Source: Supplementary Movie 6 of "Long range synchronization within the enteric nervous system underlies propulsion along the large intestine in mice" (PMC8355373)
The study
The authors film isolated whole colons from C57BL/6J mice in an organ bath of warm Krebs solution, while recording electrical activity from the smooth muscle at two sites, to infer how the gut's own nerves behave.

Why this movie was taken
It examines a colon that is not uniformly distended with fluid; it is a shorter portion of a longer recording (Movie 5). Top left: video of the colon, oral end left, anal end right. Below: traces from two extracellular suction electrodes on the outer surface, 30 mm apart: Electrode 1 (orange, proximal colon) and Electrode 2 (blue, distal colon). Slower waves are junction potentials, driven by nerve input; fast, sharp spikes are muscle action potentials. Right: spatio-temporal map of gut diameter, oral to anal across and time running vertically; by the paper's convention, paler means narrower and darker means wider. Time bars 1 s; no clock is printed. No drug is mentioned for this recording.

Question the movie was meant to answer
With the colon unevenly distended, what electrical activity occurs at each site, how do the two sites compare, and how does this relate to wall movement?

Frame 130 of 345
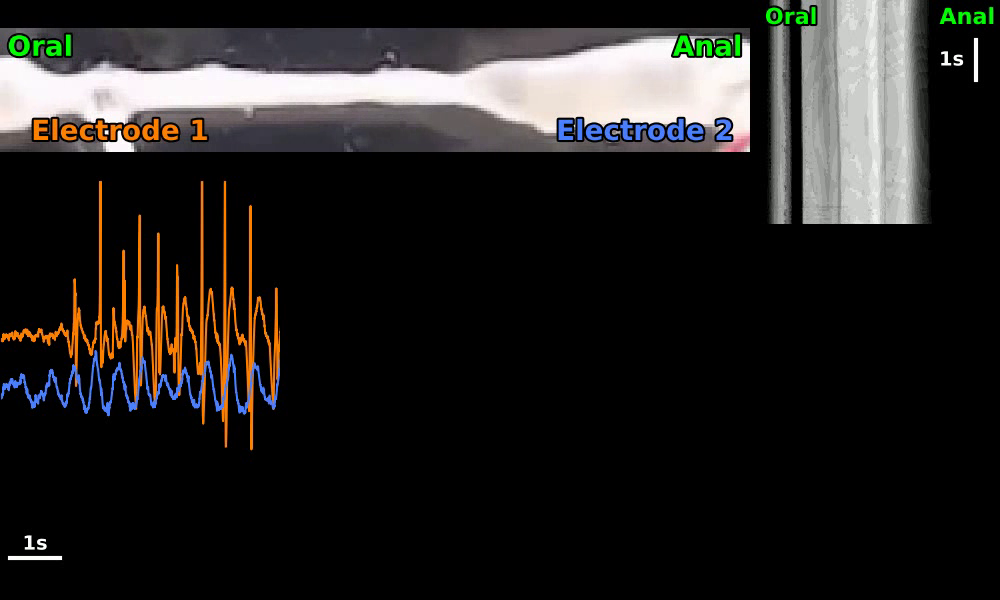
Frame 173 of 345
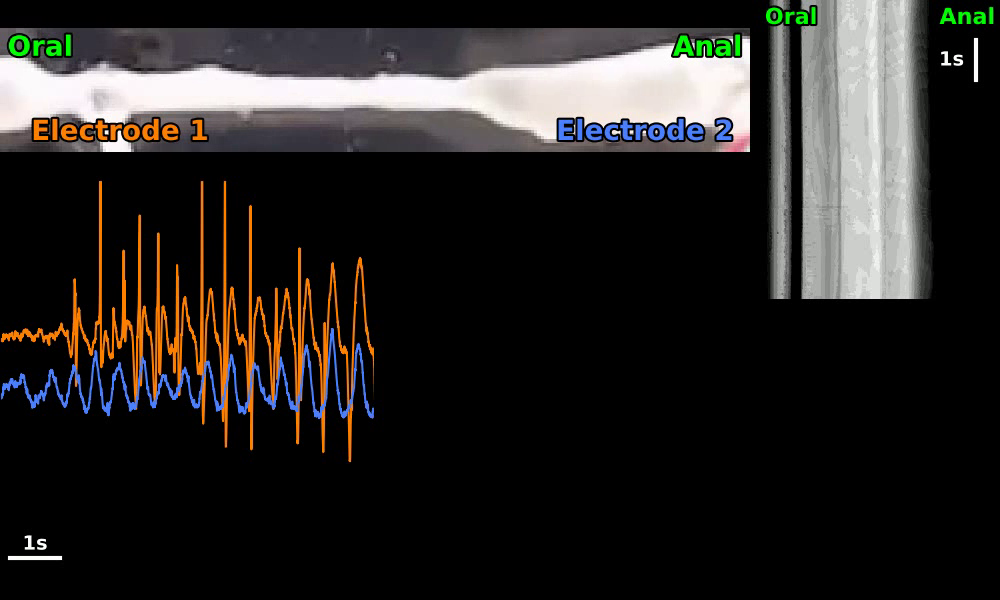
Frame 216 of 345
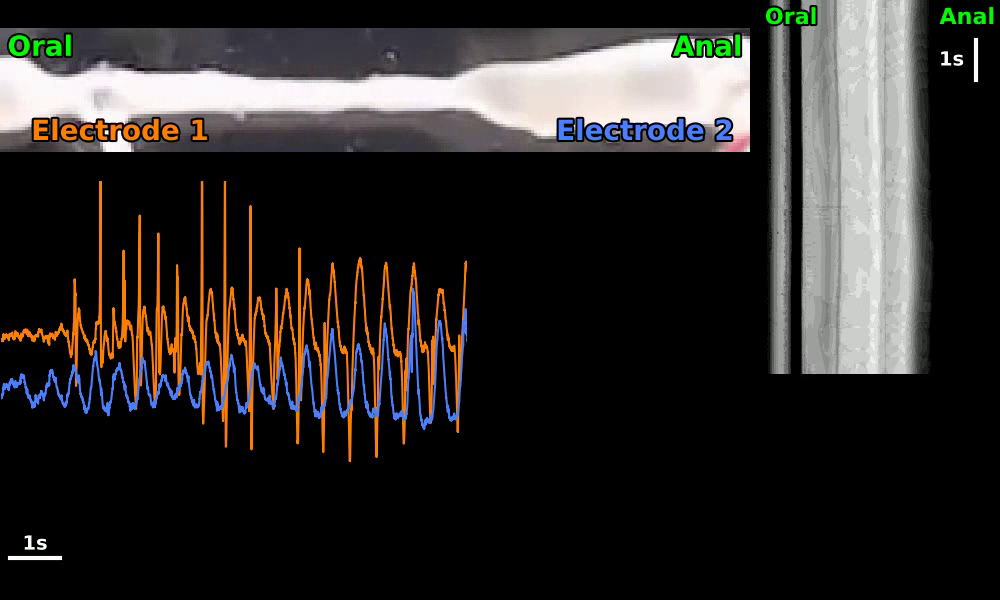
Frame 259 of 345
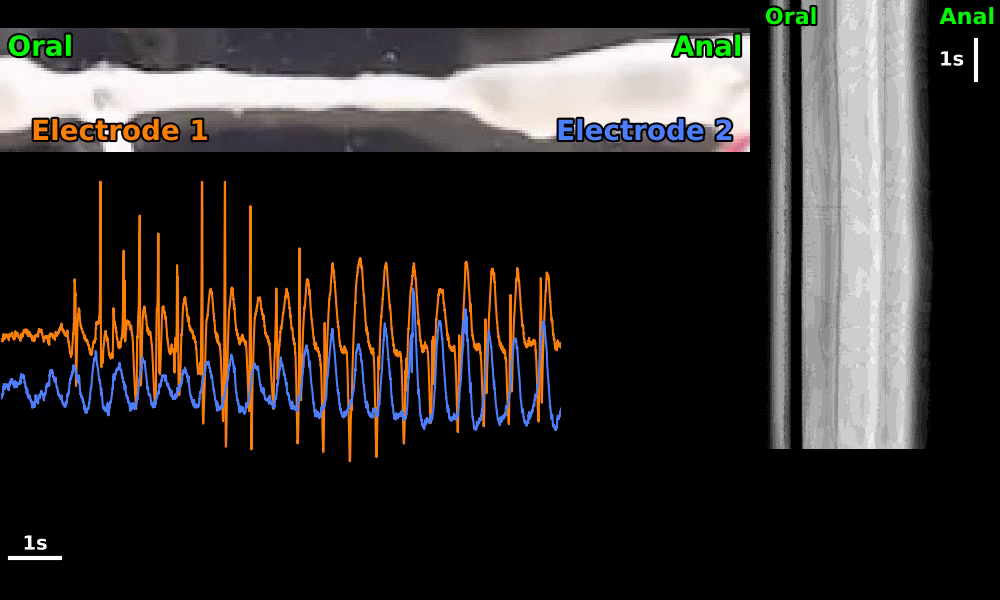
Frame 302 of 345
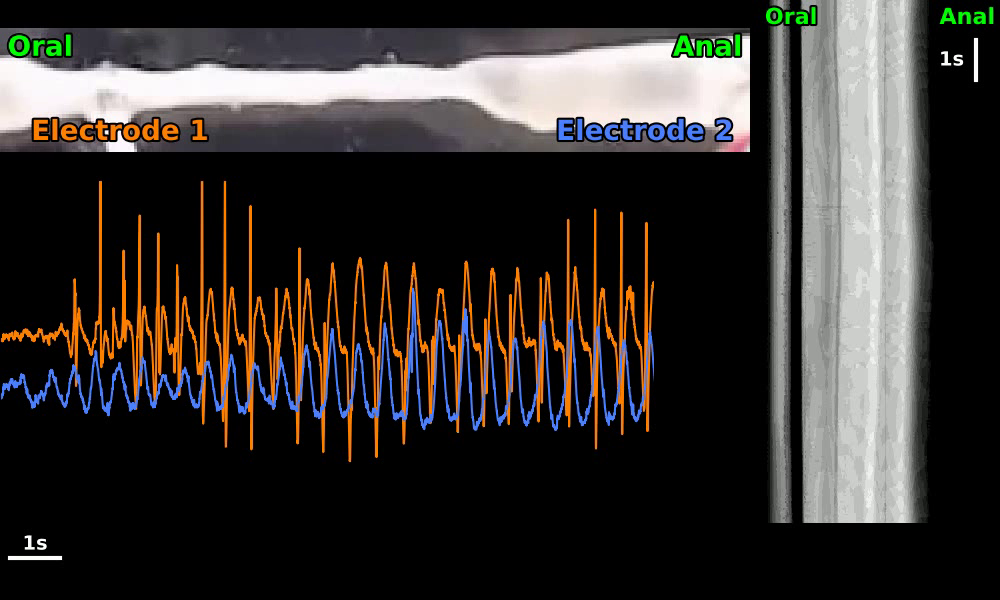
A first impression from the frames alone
Proximal and distal slow-wave amplitudes dip and recover together within a single cycle. Seen: the slow wave near 7.65 s is large at both electrodes, the next is smaller at both, and the one after is larger at both. The notes report shared timing and a slow parallel growth. Matching amplitude from cycle to cycle is a stricter sign of a common drive, because two coupled oscillators could share timing without sharing strength. Inference: the number or synchrony of active motor neurons may vary together over 30 mm in each burst, despite unequal stretch. The dip covers one cycle only. Common-mode pickup through a shared reference could also cause it, although the distal waves later shrink while the proximal humps hold, which argues against simple pickup.

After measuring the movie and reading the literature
Shared one-beat dip is partly spike contamination
One smaller beat is clear at the near end of the mouse colon, but at the far end most of the apparent dip comes from a brief spike on the beat before it (and a small one on the beat after), and two other recordings do not show a consistent beat-by-beat match in strength.

The tests that could settle this claim (raw traces over many motor complexes, local references, a cut between the electrodes) cannot be run on these movies. What follows concerns one event in one recording.

The colon's nerves fire about twice a second, and each burst produces a slow junction potential in the muscle. The source paper shows that these are matched in time over 30 mm. The candidate claim is that they are also matched in strength, because a smaller beat near 8.15 s lies between two larger ones at both electrodes.

The proximal part holds: the hump falls from 87.5 to 62 px and returns to 88.5, with a flat top and a 10-14% smaller area. The distal part is largely a reading of raw peaks, 131, 100 and 112 px. The first carries a clear fast deflection, spanning 83 px in one column against 17-43 px in the other 15 cycles. The third has a notched top that is visible but barely separable by number (43 against 37 px). The authors' Supplementary Fig. 3f-h draws both. What remains of the distal dip is 0-8% by median filter, area and template fits, within the usual -19 to +22% variation. Two results go the other way: the falling limb alone gives 22%, and the 7-px median shaves spike-free cycles as well. That the deflections are action potentials is inference; movement of the distal wall at frames 185-192 may add to the first.

Across the train, the answer depends on definition: r from -0.20 to 0.63. In the late phase it reaches 0.51 with light filtering, but no version is significant once comparisons touching the two spike beats are left out (n = 11). Of two other 30-mm recordings, neither shows a consistent match: Movie 7 is positive for two light-filter definitions and near zero for others, and Movie 4 is negative. The method can see matching at 1 mm, r = 0.89, though only 0.34-0.67 in the common pipeline. A 10% common modulation could be missed.

Common-mode pickup is unlikely, because proximal spikes leave no mirror in the distal trace. The two amplitudes do rise together over the burst (r = 0.75), which fits the ordinary envelope of a motor complex.

The nearest paper is the source itself, which plots these beats without discussing their heights. Nothing is established as new. Matched strength is not shown; it is not excluded either, and recordings with muscle spikes blocked, as in Fig. 5c, would be the right place to test it.

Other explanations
1. Shared drive strength over 30 mm. For: the proximal dip is real; r = 0.59-0.63 with light filters and percentile baselines; amplitude trends correlate, 0.75; falling-limb fit 22%. Against: trough baselines give 0.28, 0.24, -0.10 for 3, 5, 7 px; nothing significant without the spike cycles; inconsistent in Movie 7, negative in Movie 4. About 0.17.

2. Chance coincidence, with no spike effect: a 6-8% distal dip is smaller than most single-cycle changes there. About 0.1 on its own; also part of the main explanation.

3. Common-mode pickup. Against: large proximal spikes leave no matching distal deflection, and the distal spike (x = 411-414) follows the proximal one (402-405). The reference arrangement is not given in the Methods passages read. About 0.03.

4. Movement at the distal electrode: the wall sways around frames 150-195, overlapping the spike at frames 191-192; no motion run at the 465 cycle. It may add to the 413 deflection; compatible with the main explanation.

5. Percentile baseline error shared by both channels through cycle length: raises r (0.63 against 0.28); inference.

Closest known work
PMC8355373 (source, opened): same 2-Hz junction potentials synchronised over 30 mm, and the same beats plotted; differs in not testing per-cycle height.

PMC7418536 (opened, passages): about 2-Hz nerve bursts coordinated with muscle oscillations; differs, no two-site amplitude test in the passages read.

PMC3796268 (opened, passages): mouse colon intracellular recording, cites 2-Hz oscillations; differs, mean slow depolarisation only.

PMC9837477 (opened, passages): guinea pig colon, suction electrodes with video; differs, no amplitude matching in the passages read.

Left as new: nothing established. Five searches of openly licensed papers gave no test of per-cycle amplitude matching over 30 mm, so the question is open rather than answered.

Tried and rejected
Flank-masked Gaussian fits (121, 95, 95 px): spike leaks into the flanks. Single-limb template fits: unstable, rising limb 41-293 px. Automatic reversal detector: missed the visible spike at 413. Percentile baselines: raise r. Power: injected 20% common modulation gives median r 0.49, 10% gives 0.22, so a weak match could be missed. Redraw or splice: no sign. Movie 5: same recording, coarser time scale.

